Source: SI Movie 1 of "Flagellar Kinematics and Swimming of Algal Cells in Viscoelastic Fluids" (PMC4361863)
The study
The authors film the green alga Chlamydomonas reinhardtii (wild type), which has an ellipsoidal cell body about 10 µm in size and two anterior flagella each about 10 µm long. They compare swimming in Newtonian fluids (buffer, with or without Ficoll) and in viscoelastic fluids (dilute polyacrylamide solutions), tracking the cell centroid and the flagellar shapes.

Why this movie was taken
It is one of three supplementary movies that document the gaits seen in the experiments, so that cells could be sorted before analysis. Single panel, no fluorescent marker: one cell in a liquid film about 20 µm thick, stretched on a wire frame. The Methods state dark-field microscopy at 20× or 60× and a high-speed camera at 600 frames per second; whether every recorded frame is kept in this file is not stated. There is no printed clock or scale bar. Which fluid this cell is in is not stated.

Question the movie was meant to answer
How do the two flagella move relative to each other over successive beats, and how does the cell body move meanwhile?

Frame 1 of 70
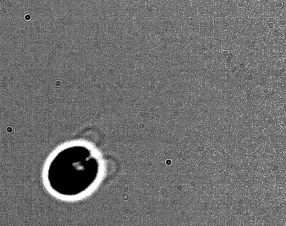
This is a single *Chlamydomonas* cell, pulled through the fluid by two flagella rooted side by side at its anterior pole. In each flagellum, dynein motors slide the microtubule doublets of a 9+2 axoneme against one another, and structural constraints turn that sliding into travelling bends. In the usual breaststroke, both flagella sweep back nearly extended (power stroke), then fold and return close to the body (recovery stroke). At this scale viscosity overwhelms inertia, so net progress depends on the two strokes differing in shape, and the body should respond almost instantly to flagellar force. The two flagella differ intrinsically (cis, nearer the eyespot, and trans). Other work implicates fibres linking their basal bodies, along with fluid forces and body rocking, in keeping them in step. This movie asks whether they stay in step over successive beats, and how the body moves meanwhile.

Here the flagella emerge on either side of the anterior pole, and both arch outward and hook back toward their own flank. These near mirror-image shapes suggest similar phases, probably in the folded part of the cycle, around the end of the power stroke or in recovery. One still cannot show beat direction, lasting synchrony or swimming.

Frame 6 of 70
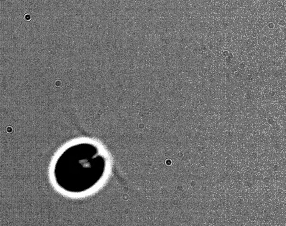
Both flagella finish a recovery stroke and then sweep back together in a power stroke, pulling the cell forward: a synchronous breaststroke. The folded loops first unroll toward the front, so the earlier frame was in recovery rather than at the end of a power stroke. As they unroll, the body slips slightly backward; once the flagella swing outward it reverses and advances anterior end first, ending about a tenth of a body length or more ahead of where it began.

This prompt reversal is expected where viscosity dominates and there is no coasting. Sweeping broadside, a nearly straight flagellum meets more drag than one drawn forward while folded, so advance exceeds backslip. Dynein activity probably alternates between opposite sides of each axoneme to switch the bending direction.

The two flagella beat in phase, now reaching out to either side, but not as perfect mirror images. Midway through unrolling, the left one (seen with the anterior pole leading) is already pointing forward while its partner is only faintly opened. As the pair opens, the body swings about 3–4° to the right. An earlier push from the left flagellum would turn the cell that way, so the two are probably offset by a small part of a beat. Their faint outer portions limit finer comparison, and this is only part of one beat.

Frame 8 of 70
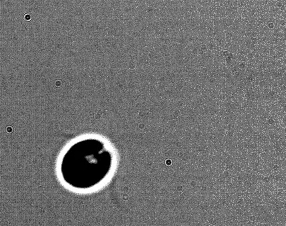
The cell continues the same synchronous power stroke, with both flagella sweeping from straight out at the sides to obliquely back along the flanks while the body moves forward. They swing rearward together, so there is no phase slip, but the left one ends closer to its flank than the right. The body advances anterior-first by roughly a seventh of its length, with no sign of backslip.

The body also turns about 2° back to the left, undoing part of its earlier swing to the right. The right flagellum still stands further out from the body, so it probably pushes for slightly longer and turns the cell away from its own side. Sideways forces and torques therefore cancel only roughly at any one moment.

Dynein sliding is probably still driving the bend near each base that carries the shaft backward. The second step is about a third shorter than the first, so thrust is already falling as the flagella lie less broadside to their motion. Neither flagellum shows a clear recovery fold yet, although their faint tips could hide its onset.

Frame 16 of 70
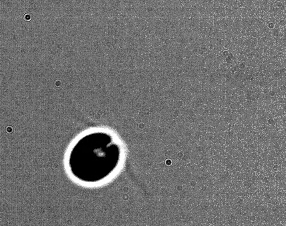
The cell completes its power stroke, makes a synchronous recovery and starts the next power stroke. At the turnover, body advance nearly stops, supporting the earlier fall in thrust. Bends near the flagellar bases then fold both shafts toward the anterior pole, forming loops on either side. While these loops form, grow and begin to unroll, the body slips back by roughly a twelfth of its length, and it stops only as the shafts come to point forward. Once the flagella open outward and sweep rearward, it moves forward again, fastest as they pass through broadside. The net gain is about a sixth of a body length.

Dynein activity has probably switched sides, with the new bend travelling tipward to peel each flagellum forward at low drag. The left loop opens slightly ahead of the right, as in the previous recovery, and both then reach out to similar angles. The body again rocks: about 2–3° to the left as the loops form, then about 3° to the right as they open. Similar postures return after about nine frames, suggesting roughly 65 beats per second if every 600-fps frame was kept.

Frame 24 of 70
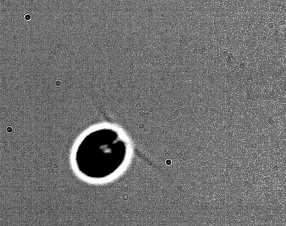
The cell finishes its power stroke, makes another synchronous recovery and drives into the next power stroke, supporting a sustained breaststroke. Both flagella sweep far back along the flanks as the body still advances. A recovery bend shows first beside the left of the anterior pole while the right shaft still trails; paired loops follow, and the body slips back by roughly a tenth of its length, fastest as the loops extend forward. It stops as the shafts come to point ahead. Once they straighten, the body moves forward again, fastest as they approach right angles to its axis, where broadside drag gives efficient thrust.

The cell ends about an eighth of a body length ahead, slightly earlier in the stroke than eight frames ago, which fits a beat of about nine frames. The left flagellum again begins recovery and unrolls a fraction of a frame ahead, and the two match closely by the power stroke. The body turns about 4° to the left by the time loops are full, then about as far back. Any cis–trans difference in intrinsic rhythm is thus held to a small offset, probably by coupling, though the movie cannot show which kind. The internal bright patch keeps its place relative to the notch, so the cell rocks in the plane without appreciable rolling.

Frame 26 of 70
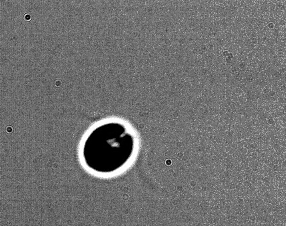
The cell carries its third observed power stroke through its productive middle: both flagella sweep from nearly broadside to obliquely back beside the flanks, and the body advances anterior-first by about a sixth of its length. The sweep resembles that seen 18 frames earlier. The advance is somewhat greater, as expected if two beats last slightly more than 18 frames, so that this view starts a little earlier in the stroke. The thrust itself need not have changed.

The two flagella swing back together, and the body turns only about 1° to the left, so left and right forces are nearly balanced in this part of the stroke. The right flagellum, whose outer part can be traced farther, is swept back near the cell, while its faint distal stretch points more outward. This is probably viscous drag making the tip trail as basal dynein sliding drives the shaft.

The second step is about a fifth shorter than the first, so thrust has begun to fall as the shafts pass broadside. Neither flagellum shows a clear recovery fold, so the turnover has not visibly begun.

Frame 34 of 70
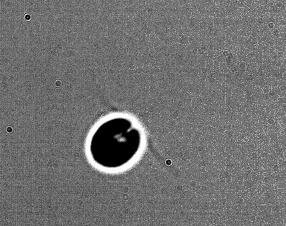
The cell completes its third observed power stroke, recovers synchronously and enters a fourth, so the breaststroke persists without a phase slip. Just after the previous frame the body still edges forward as the right flagellum trails along its flank. Paired loops then bulge beside the anterior pole and extend forward, and the body slips back by roughly a tenth of its length, fastest as the loops reach their full height. It reverses without a real pause as the shafts come to point forward.

As both shafts swing outward nearly straight, the body advances by about a fifth of its length, its fastest step coming as they reach right angles to its axis. The net gain is roughly a seventh. The new bend probably starts near the base and travels tipward, so most of each shaft is drawn forward lengthwise at lower drag.

The cell ends slightly earlier in the stroke than eight frames ago, again fitting a beat of about nine frames. The left loop is taller and opens first, as in earlier recoveries, and the pair matches again by the power stroke. The body turns about 4° left as the loops form and about 3° right as they open, so torques are unbalanced within the beat even though they nearly cancel over it.

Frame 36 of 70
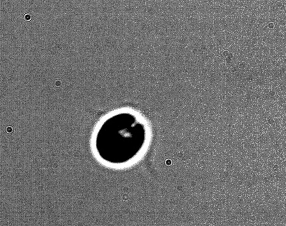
The cell carries its fourth observed power stroke toward its end: both flagella sweep from nearly broadside to lying back along the flanks, and forward drive fades. The body advances anterior-first by about an eighth of its length, but its second step is less than half the first. This shows the loss of thrust more clearly than the earlier power-stroke pairs, probably because the flagella have less broadside motion left as they near the flanks. With no coasting at this scale, the body slows as soon as they stop pushing effectively.

The right flagellum trails past its flank with its faint outer stretch angled outward, again suggesting viscous drag on the tip. On the left, a bend already bulges beside the anterior pole while the outer stretch still lies along the flank, so this flagellum is entering recovery slightly first, as it did two beats earlier. The body meanwhile turns about 3° to the left. The trailing right flagellum probably still pushes when the left no longer does, which would turn the cell that way. No loop has formed and the body has not yet slipped back, so the offset is a small part of the beat rather than a phase slip.

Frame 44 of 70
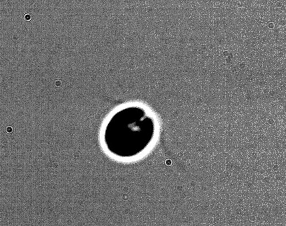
The cell turns its fourth observed power stroke over into a synchronous recovery and carries the fifth past its productive middle, so the breaststroke continues without a phase slip. Just after the previous frame the body begins to slip back and bends appear beside the anterior pole on both sides, so the bulge seen earlier on the left was the start of a recovery bend. Its lead was no more than about a frame, because the right flagellum follows at once and the two form paired loops.

As the loops extend and unroll forward, the body slips back by roughly a tenth of its length. Forward motion resumes as the shafts open and is fastest as they sweep through broadside, recovering about a quarter of a length or slightly more, for a net gain of nearly a fifth.

Both flagella now angle back, slightly less far than eight frames ago, again fitting a nine-frame beat. The left shaft points forward first during unrolling, and the body then swings about 3° to the right, reversing its turn at the end of the last power stroke. The offset therefore does produce torque, but its sign changes within the beat, so little of the turn accumulates. Coupling is probably holding the offset small.

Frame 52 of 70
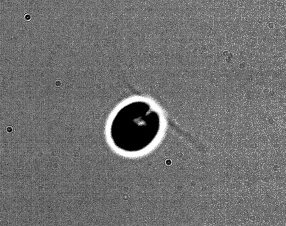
The cell finishes its fifth observed power stroke, makes another synchronous recovery and brings its sixth to the broadside position. With the flagella swept back along the flanks, the body first edges forward by about a twentieth of its length. Paired loops then form beside the anterior pole and extend as the shafts are drawn forward, and the body slips back by roughly a tenth. Once both shafts open nearly straight, it advances by about a sixth or slightly more, fastest as they reach right angles to its axis. The net gain is about an eighth to a seventh.

Recovery bends appear on both sides before the loops, the left slightly more raised, and the left flagellum again unrolls first. The body turns about 4° left by the time the loops are full and then about 3° right as they open. This is now the same sequence beat after beat, so the small lead is a steady feature of this cell's stroke rather than a chance mismatch.

The nine-frame rhythm persists. In pipette-held wild-type cells, most pairs stay synchronous for more than 20 s while some slip often (PMC3973360), so this brief run establishes the gait, not its long-term stability.

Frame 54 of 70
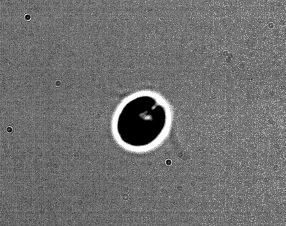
The cell drives its sixth observed power stroke through its productive middle and into its later part. Both flagella sweep from broadside to lying obliquely back along the flanks, and the body moves anterior-first by about an eighth to a seventh of its length. The second step is roughly three-quarters of the first, so thrust is falling as the shafts near the flanks, but less sharply than in the fourth stroke. That difference could simply reflect slightly different sampling within the beat.

The posture resembles that of 18 frames earlier, including the right flagellum trailing rearward and the left visible mainly as a short stretch close to its flank, which again fits two beats of just over nine frames. The flagella swing back together while the body turns 1–2° to the left. That fits the right flagellum, which still stands further out, giving slightly more of the late push. No recovery loop or backslip is visible, so rearward-driving dynein activity probably still dominates, although a new basal bend could be hidden beside the body.

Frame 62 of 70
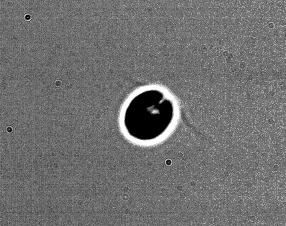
The cell turns its sixth observed power stroke over into a synchronous recovery and drives the seventh past broadside. As the body's forward motion dies away within a hundredth or so of its length, bends appear close to the anterior pole on both flanks, while the right flagellum's outer stretch still trails rearward. This supports a recovery bend that starts near the base and moves tipward, probably as dynein activity switches sides there before the rest of the axoneme follows.

The bends then grow into paired loops and unroll forward. The body slips back by roughly a twelfth of its length at a fairly steady rate until the shafts point forward, then reverses. As they open nearly straight and sweep to broadside, the body advances by nearly a quarter of its length, fastest near broadside, for a net gain of about a sixth.

The posture is slightly earlier in the stroke than eight frames ago and resembles that of 18 frames ago, so the nine-frame rhythm holds. Midway through unrolling, the left flagellum already points forward while the right is still looped, a lead of perhaps half a frame, and the pair matches again by broadside. Meanwhile the body rocks about 4° left and then about 5° right. No phase slip is visible.

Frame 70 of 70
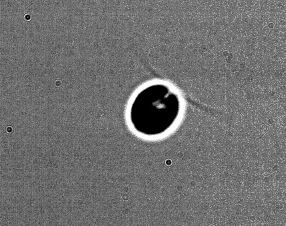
The cell ends its seventh observed power stroke, recovers synchronously and brings the eighth close to broadside. As the flagella reach the flanks, the body gains a last twelfth or so of its length. Paired loops then form beside the anterior pole, and the body slips back by about as much while they extend forward and start to unroll. Mid-unrolling, the left flagellum already points forward while the right still hooks back, the same brief lead as in earlier recoveries. Both then open at similar angles and the body advances by about a seventh, fastest near broadside. The body turns about 6° left as the stroke ends and the loops form, then about 4° right as they open.

The posture again matches that of 18 frames earlier. Over about seven and a half cycles the cell has therefore held an in-phase breaststroke, with the body moving forward and back along a nearly straight path, rocking slightly from side to side, and gaining between one and a half and two body lengths. Coupling between the flagella probably keeps their offset small and steady, but the movie cannot separate basal-body fibres from fluid forces or from the rocking itself.

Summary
This *Chlamydomonas* cell swims by breaststroke. Dynein-driven bends sweep both flagella rearward nearly extended, at high drag, then new bends near their bases draw them forward folded, at lower drag. With no useful inertia, the body follows each phase almost at once. The first recovery gave way to a power stroke by frame 6. Later recoveries fell within frames 8–16, 16–24, 26–34, 36–44, 44–52, 54–62 and 62–70, each followed by renewed drive, with an eighth power stroke under way at frame 70. Each beat took about 9.2 frames. That is about 65 beats per second, and about 0.12 s in all, if every 600-fps frame was kept. The body slipped back about a tenth of its length per recovery, fastest as the loops extended forward and without a real pause before the next advance. It still gained between a fifth and a quarter of a length per beat, and between one and a half and two lengths overall.

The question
The flagella beat together, in phase and nearly as mirror images, while the body moves forward and back with net anterior-first progress. Paired loops (frame 1 and each later recovery) and matched side reach (frames 34, 52, 70) show the synchrony. The match is not perfect: the left flagellum, seen with the anterior pole leading, unrolls first in recovery after recovery (clear near frames 12, 21, 30, 58 and 67) by about half a frame, and the body rocks about 5° from side to side in each beat. No phase slip occurred. The movie answers the question clearly for this cell over about seven beats, but the exact size of the lead is less certain, because the outer flagella are faint and frames are few per beat. It cannot show long-term stability, the coupling mechanism or the effect of the fluid.

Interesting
1. The small lead and the rocking go together. The body turns left late in the power stroke and as loops form, when the right flagellum is still further out, and turns right as the left one opens first. In pipette-held wild-type cells, one flagellum lags by about a twentieth of a beat, mostly in recovery (PMC3973360), much like this. I am confident of the rocking and of which side leads, less so of the causal link. Higher frame rates with the eyespot identified would show whether the leader is cis or trans.

2. The cell turns slowly. Left and right swings do not quite cancel, leaving about 2° to the left per beat, or about 13–14° over the movie at matched phases; the path appears to bend the same way, but less. One flagellum may push slightly harder, or this may be part of a helical path. I am fairly sure of the turn, but not of its cause. Longer tracks, in wild type and cis–trans dominance mutants, would test this.

3. The cell hardly rolls: its inner bright patch keeps its place relative to the notch, and both flagella stay in view at the sides. Free cells roll once or twice per second (PMC7617974), so an eighth to a quarter turn might be expected in 0.12 s. The thin film may suppress rolling, or the beat may be unusually planar. Confidence is moderate, and comparing film thicknesses would test it.

